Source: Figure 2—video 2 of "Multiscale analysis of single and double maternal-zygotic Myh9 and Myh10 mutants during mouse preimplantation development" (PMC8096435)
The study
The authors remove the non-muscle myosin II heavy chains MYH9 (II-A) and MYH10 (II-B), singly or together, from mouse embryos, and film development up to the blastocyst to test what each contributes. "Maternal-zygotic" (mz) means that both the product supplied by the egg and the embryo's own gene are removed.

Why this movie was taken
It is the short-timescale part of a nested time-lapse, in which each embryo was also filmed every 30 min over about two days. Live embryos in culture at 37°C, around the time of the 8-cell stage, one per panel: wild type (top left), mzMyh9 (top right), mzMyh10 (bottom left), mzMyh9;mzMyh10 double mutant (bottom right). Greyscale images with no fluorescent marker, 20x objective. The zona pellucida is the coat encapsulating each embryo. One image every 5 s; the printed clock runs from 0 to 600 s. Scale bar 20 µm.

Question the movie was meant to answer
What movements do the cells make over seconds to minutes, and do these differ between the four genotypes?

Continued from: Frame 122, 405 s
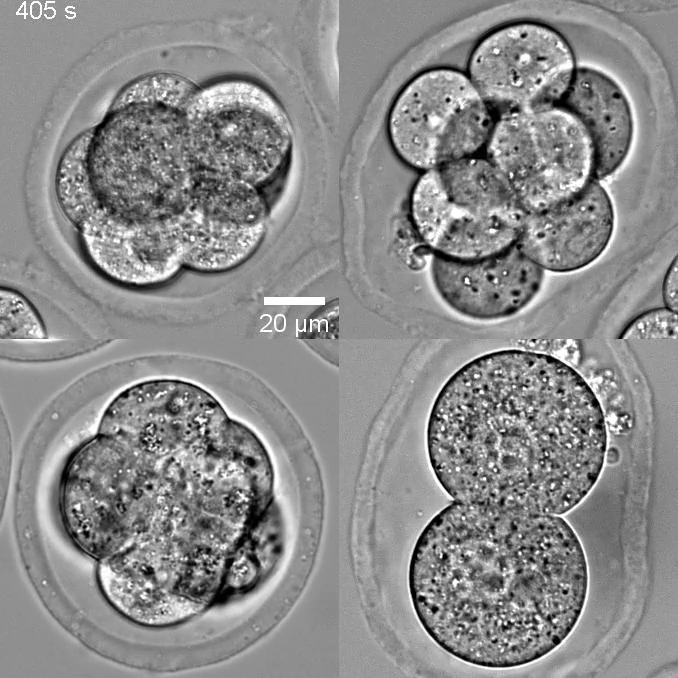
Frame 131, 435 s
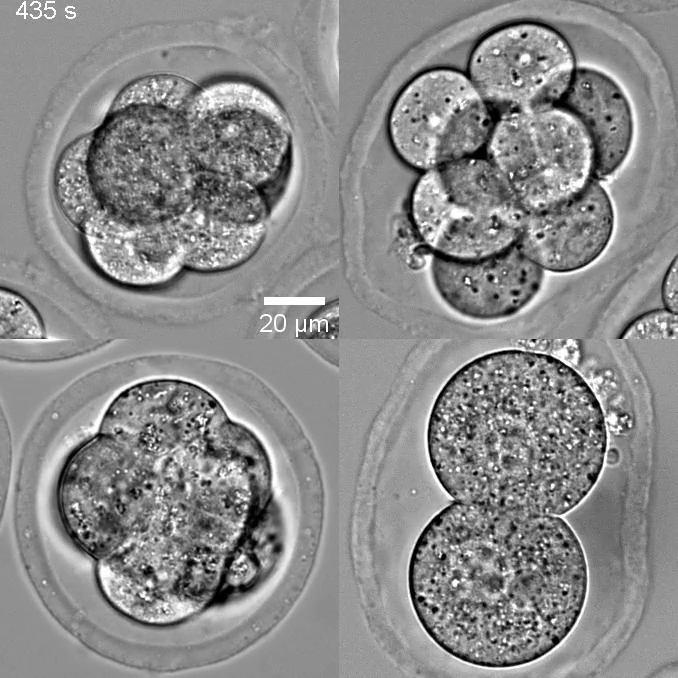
Wild-type blastomeres complete another swing. The wedge-shaped cell domes again, its upper border becoming distinct and highest near 420 s, and its free end pushes out by about 0.3 µm by 435 s as its upper neighbour's lower border draws back to an oblique line. The previous, weaker high was near 345 s, so this cycle lasted about 75 s, close to the earlier ones and within the one-to-two-minute range known from other work. The neighbour's free side moves outward by about 0.4 µm while the upper peripheral cell behind it draws back by a similar amount, reversing their last exchange. Which cortex leads remains unknown, and cell tilt may contribute.

In mzMyh10, the left cell takes on a rounder, clearer inner border and its free surface bulges outward by about 0.4 µm, while the lower cell draws in by about the same. Because inner and outer borders change together, this supports a weak pulse, probably powered by MYH9, although a small shift or roll of the embryo remains possible. The mzMyh9 and double-mutant cells keep their outlines and contacts, and the rim of the double mutant's lower nucleus-like body is now barely visible.

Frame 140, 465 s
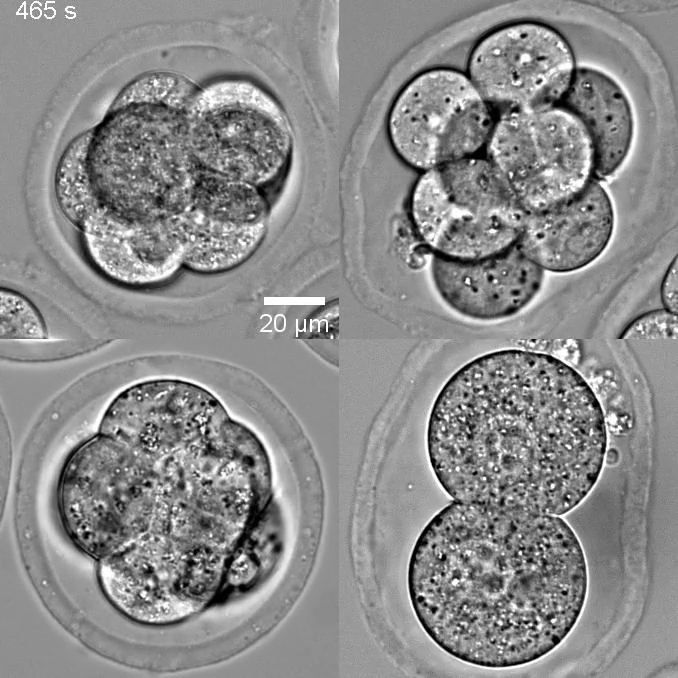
Wild-type blastomeres carry on pulsing, now with smaller swings at the wedge-shaped cell. Its upper border dips by about 0.4 µm near 450 s and then lifts and sharpens, while its free end barely moves; the upper neighbour's lower edge also becomes distinct, leaving a clearer cleft between them by 460–465 s. Probably both cortices are under tension here, so the pair need not always trade shape in strict opposition; slight tilt could also sharpen these borders. The topmost cell bulges outward by about half a micrometre on the side facing the upper neighbour, suggesting local cortical softening or cytoplasm displaced from elsewhere in that cell.

In mzMyh10, the left cell loses its rounded inner border, and a longer, straighter contact with the lower cell comes into view. This could be relaxation of the pulse suggested at 435 s, but the left free surface barely moves, so a focus change remains equally plausible.

The mzMyh9 and double-mutant cells keep their outlines and contacts while granules shift, still without a visible surface cycle.

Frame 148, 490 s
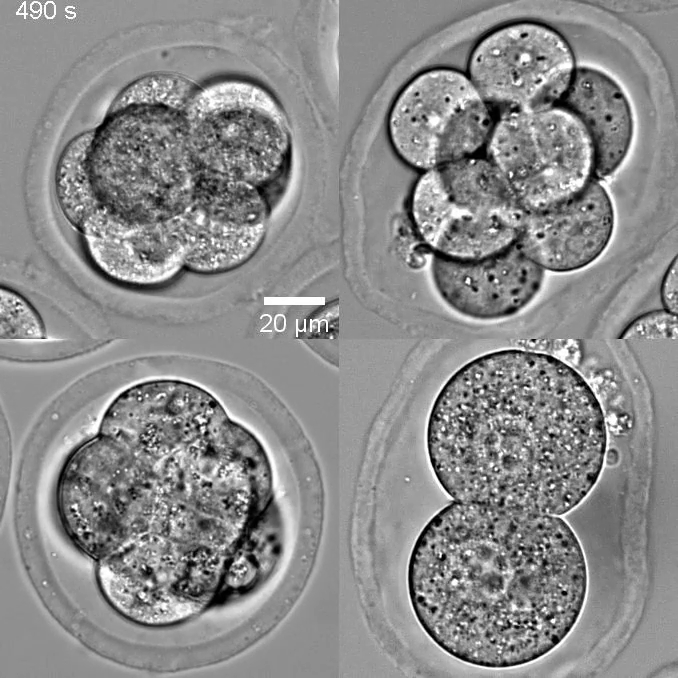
Wild-type blastomeres are partly undoing the previous shape change, again suggesting short-lived local tension. The topmost cell, which bulged by 465 s, draws its free surface back by about 0.3–0.5 µm, as expected if its cortex retightens or displaced cytoplasm returns. At the same time the wedge-shaped cell pushes its free end out by about 0.3 µm, and the cell beneath it and the upper peripheral cell also move outward by about 0.3 µm. The topmost cell thus moves against the cell beneath the wedge, as it did by 380 s. The cleft between the wedge cell and its upper neighbour becomes less distinct; a roll through focus could add to this.

In mzMyh10, the inner contact lines fade, the lower cell's free surface moves outward by about 0.4 µm and the right-hand one draws in by about 0.3 µm, so weak surface movement continues. The mzMyh9 cells keep their shapes and contacts. In the double mutant, the lower cell's nucleus-like body remains faint beside a steady notch, with no sign of division.

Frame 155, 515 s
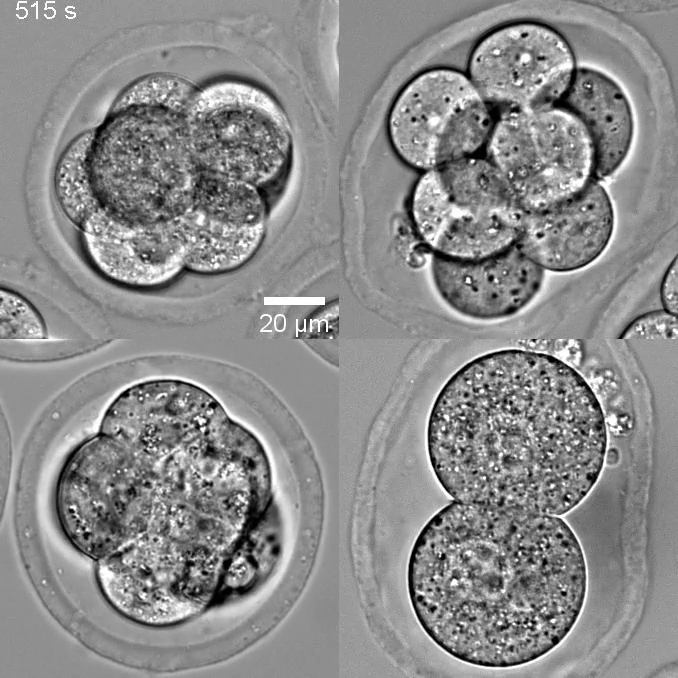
Wild-type blastomeres trade outward and inward movement again. The cell beneath the wedge bulges by a further 0.3 µm to a peak near 510 s, and the upper neighbour's free side also moves outward by about 0.3 µm, while the upper peripheral cell behind it draws in by about 0.4 µm. The wedge-shaped cell, pushed out near 495 s, draws its free end back by about 0.3 µm, although a notch still separates it from its neighbour. The neighbour and the cell behind it have now opposed each other in several swings, as if one pushes the other or they share a tense cortex border; overlap and focus make this hard to settle.

In mzMyh10, the left cell's contact with the lower cell becomes clearer, a second faint arc appears inside its free edge, and that edge moves outward by a few tenths of a micrometre. This fits another weak pulse but is not firm evidence of one. The mzMyh9 and double-mutant cells keep their outlines and contacts while granules shift; the double mutant's larger nucleus-like body is still barely outlined.

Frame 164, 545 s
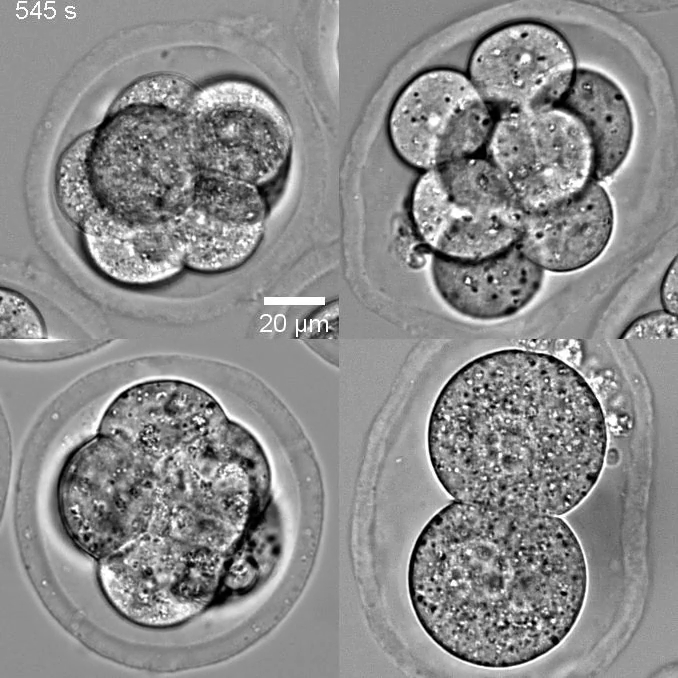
Wild-type blastomeres draw several surfaces in together. The wedge-shaped cell's free end is most withdrawn near 525 s, about 70 s after its previous withdrawal, and its upper side looks flatter by 535–545 s as its upper neighbour's lower border becomes a sharp, continuous curve. The contact itself shifts by only about 0.2 µm, so tilt probably sharpens that curve. The cell beneath the wedge retreats by about 0.4 µm, and the neighbour's free side by a similar amount. Probably several cortices tighten in the same half-cycle here; the repeat time stays close to that of earlier swings.

In mzMyh10, the left cell's inner arc fades and its granules regroup, while the contact with the lower cell grows more distinct. The lower cell's free surface moves outward by about 0.5 µm as the right-hand cell's draws in by about 0.3 µm, so movement continues there, though its cause is uncertain. The mzMyh9 and double-mutant cells keep their outlines and contacts, with no comparable exchange.

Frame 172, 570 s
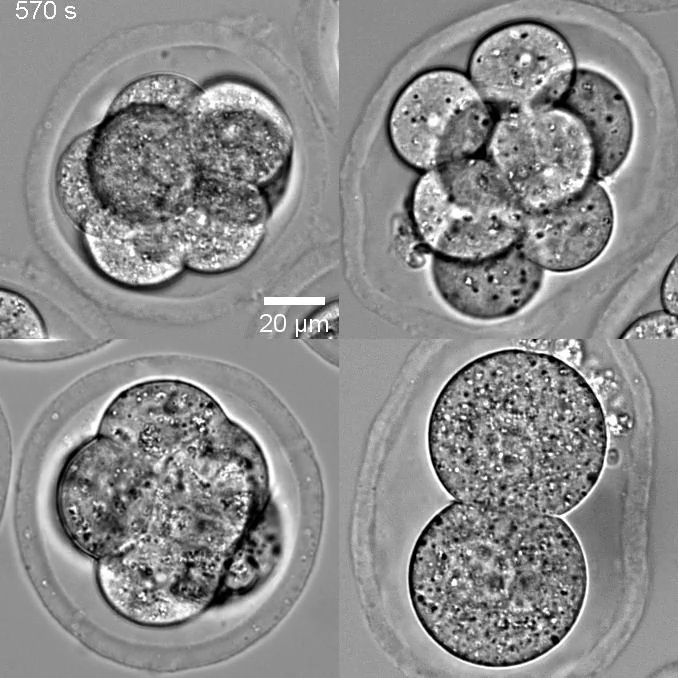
Wild-type blastomeres quickly reverse their latest change. The wedge-shaped cell pushes its free end out by about 0.5 µm, to a peak near 570 s and about 75 s after the one near 495 s, while its upper neighbour's lower border loses its sharp, continuous curve and draws back to an oblique line. Other surfaces move just as much: the upper peripheral cell draws in by about 0.8 µm, the left peripheral cell by about 0.4 µm, and the cell beneath the wedge bulges slightly again. Probably some cortices tighten as others relax, with slight tilt possibly adding to the change.

In mzMyh10, the left cell's contact with the lower cell and the right-hand inner borders become less distinct as granules regroup, and the lower and right-hand free surfaces each draw in by about 0.5 µm. For the right-hand cell this continues a slow retreat that began before 545 s, so it is more than a brief flicker. The mzMyh9 cells show no matching swing. The double mutant keeps its round cells and steady notch, and its lower nucleus-like body remains barely outlined.

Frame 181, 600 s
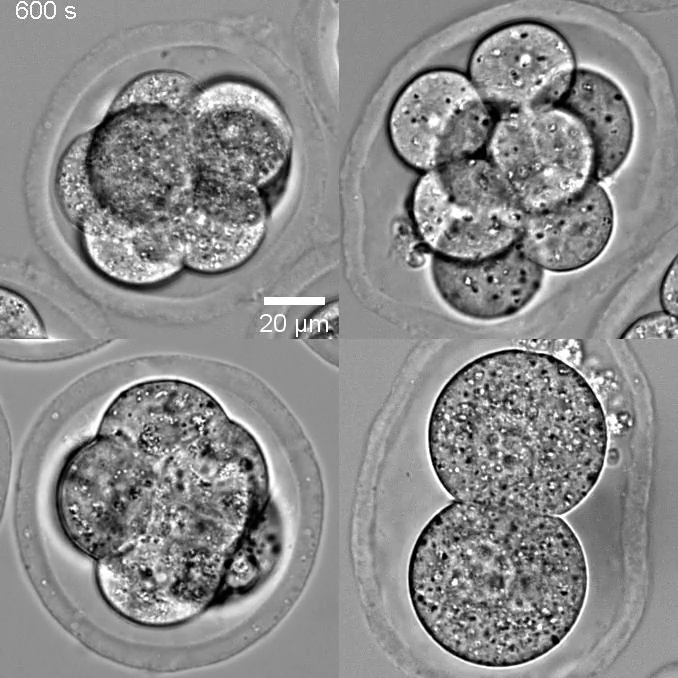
Wild-type blastomeres end the movie with tension still shifting locally. The wedge-shaped cell's free end, pushed out at 570 s, draws back by about 0.5 µm, while its upper border and the facing border of its neighbour blur together, perhaps through slight tilt. The topmost cell bulges outward by about a micrometre on the side facing the neighbour, probably because its cortex softens or its cytoplasm is displaced.

The mzMyh9 and double-mutant cells keep their outlines and contacts, and mzMyh10 changes little in this interval.

Over 600 s, wild-type surfaces rise and fall repeatedly, by about 0.3–0.6 µm and about every 65–80 s, in every cell that can be followed, without a wave visibly circling a cell. The mzMyh9 and double-mutant surfaces move by about 0.1 µm or less at that tempo, which suggests that MYH9 supplies much of the pulsing force and that MYH10 does not fully replace it. The mzMyh10 surfaces move by up to about 0.5 µm, but less regularly, so weak MYH9-driven pulsing is likely there and not certain. The double mutant's huge cells also differ in geometry, and its lower nucleus-like body has faded since about 300 s. One embryo per genotype cannot settle the comparison.

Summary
Myosin II pulling on cortical actin sets each blastomere's surface tension, and together with adhesion it determines cell shape and contact size. In wild type, every cell that can be followed moves its surface in and out by about 0.3–0.6 µm roughly every 65–80 s, as expected for periodic cortical contraction. The wedge-shaped cell's upper border, for example, is low near 90, 175, 235, 315, 380 and 450 s. Cells turn at different times, and no wave clearly circles a cell.

The mzMyh9 cells stay round, with small contacts, and their surfaces move by only about 0.1 µm at that tempo. The mzMyh10 surfaces move by up to about 0.5 µm, less regularly, and its right-hand cell withdraws by more than a micrometre over the movie, mostly after 515 s. The double mutant keeps two very large, still cells and a steady notch, probably after failed cytokinesis. Granules keep moving in all four.

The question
The movie answers this largely, for one embryo per genotype. Wild-type cells pulse with a period near 70 s. The mzMyh9 and double-mutant outlines show no such rhythm. The mzMyh10 embryo has a weaker and less regular one, clearest in its right-hand cell (0–55, 325 and 355 s). In both wild type and mzMyh10, part of the motion is the whole embryo shifting or turning inside its zona, but shape change remains after allowing for this. This fits a larger role for MYH9 than MYH10 in surface pulsing, without proving it: cell size and possibly stage differ, tilt can mimic deformation, and neither tension nor myosin is measured.

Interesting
1. Some wild-type cells move in opposition: the topmost cell against the cell beneath the wedge, and the wedge cell's upper neighbour against the peripheral cell behind it. The wedge cell's free end and its neighbour's free side do not alternate consistently. One contracting cortex may load the next, or cells may pulse independently. I am fairly confident of the opposition but unsure of its cause. Imaging cortical myosin, then separating the blastomeres, would show whether each pulses alone.

2. The mzMyh10 embryo seems to retain weak pulsing, probably driven by MYH9. My confidence is moderate for the movement and low for the cause. Volumetric membrane imaging of several embryos, with and without acute myosin inhibition, would test it.

3. The rim of the double mutant's larger nucleus-like body fades between about 300 and 435 s and does not return, while nearby granules stay sharp. The nucleus may have moved out of focus, or its envelope may be breaking down before mitosis, so my interphase reading is insecure after 300 s. In another double-mutant embryo of this study, nuclei disappear about an hour before division; in a second, a furrow forms and regresses within an hour, leaving two nucleus-like clusters in one cell. That supports failed cytokinesis as the source of the large cells here, but does not show it for this embryo. DNA and nuclear-envelope labels, plus its 30 min time-lapse, would test both.

